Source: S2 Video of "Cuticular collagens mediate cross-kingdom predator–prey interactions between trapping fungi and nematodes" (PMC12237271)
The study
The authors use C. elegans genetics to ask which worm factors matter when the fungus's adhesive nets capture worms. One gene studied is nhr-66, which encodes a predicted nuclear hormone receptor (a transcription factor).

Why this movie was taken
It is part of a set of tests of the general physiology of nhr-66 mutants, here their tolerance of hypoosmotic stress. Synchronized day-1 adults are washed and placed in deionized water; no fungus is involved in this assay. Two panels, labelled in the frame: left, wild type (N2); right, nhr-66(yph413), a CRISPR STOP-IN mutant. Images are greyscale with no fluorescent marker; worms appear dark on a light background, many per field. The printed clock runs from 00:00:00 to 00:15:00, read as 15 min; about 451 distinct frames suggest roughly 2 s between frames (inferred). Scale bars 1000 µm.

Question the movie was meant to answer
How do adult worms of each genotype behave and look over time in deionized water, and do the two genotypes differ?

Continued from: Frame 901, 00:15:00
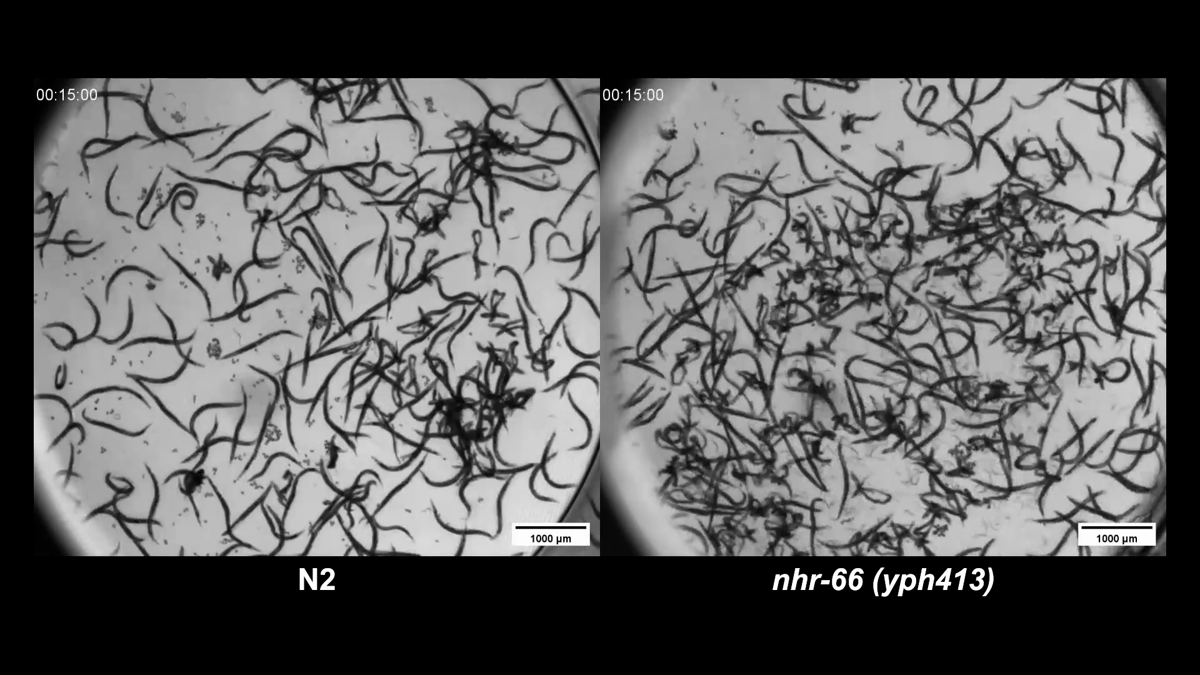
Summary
A worm bends by contracting dorsal and ventral muscle alternately against pressurised body fluid. In deionized water, osmosis adds fluid; from other work, cuticle and epidermis limit this entry and the excretory system expels the excess.

At 00:00 both genotypes look intact, and in the first minute nearly all swim. A few mutants then lie straight and rigid. From about 01:34 mutants collapse suddenly into short, ragged, folded bodies, often with eggs beside them. One edge mutant shows the sequence: straight from about 00:54 to 04:21, collapsed with a dark mid-body mass at 04:24. Another bulges at mid-body before collapsing at 06:04.

Wild type follows later and less often: one straight worm collapses beside a cluster of eggs at about 04:56, another at 06:39. Both strains also slow progressively. By 15:00 collapsed mutants fill much of the dish, while wild type has fewer collapsed worms but many still ones.

Sudden loss of turgor by rupture best explains the collapses, matching the rod-like stage and evisceration known from another hypoosmotically sensitive mutant (PMC4874355). The opening itself is never resolved.

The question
Adults of both genotypes first swim vigorously, then some stiffen and rupture. Ruptured bodies appear among nhr-66(yph413) mutants about three minutes earlier and become much more numerous. The frames at 03:55, when I find none in wild type, and at 07:33 and 15:00 show this best against 00:00. Loss of movement does not separate the strains: late in the movie about a quarter of body area stays put for half a minute in mutants and slightly more in wild type, although swimmers push collapsed mutants about.

The movie answers well for appearance and timing, consistent with reduced hypoosmotic tolerance without NHR-66. It does not give survival, because worms were not counted, stillness is not death, and the mutants are more crowded. One dish per genotype, without an isotonic control, cannot exclude wash injury or separate a weak barrier from poor excretion.

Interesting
First, intact worms lay eggs in water. Between about 02:54 and 03:42 a hooked wild-type worm pauses while about eight eggs gather beside it, then uncurls. Free egg-sized specks among wild type rise about sevenfold before the first wild-type rupture I could see. Pressure from water entry may drive laying, as other work suggests (PMC12633729), but resting laying rate is unknown here. I am fairly confident of the laying, less of the cause. Film single worms in water and isotonic buffer, with egg-laying-defective mutants.

Second, worms can stay rigid for minutes before bursting. The edge mutant was straight for about three and a half minutes and a wild-type worm for nearly three, with no measurable widening in the frames where each could be measured. The cuticle may carry rising pressure without visible stretch until a weak point gives way. The rigidity is clear; the pressure is inferred. Measure stiffness and width at higher magnification, and test return to isotonic buffer.

Third, mutants of one genotype and nominal age differ: collapsed and swimming bodies coexist at 15:00. Embryo load, local cuticle weakness or excretory capacity could set each worm's limit. The mixture is clear; its cause is a guess. Track isolated worms, score embryos beforehand, and compare dye entry and excretory pulsing.

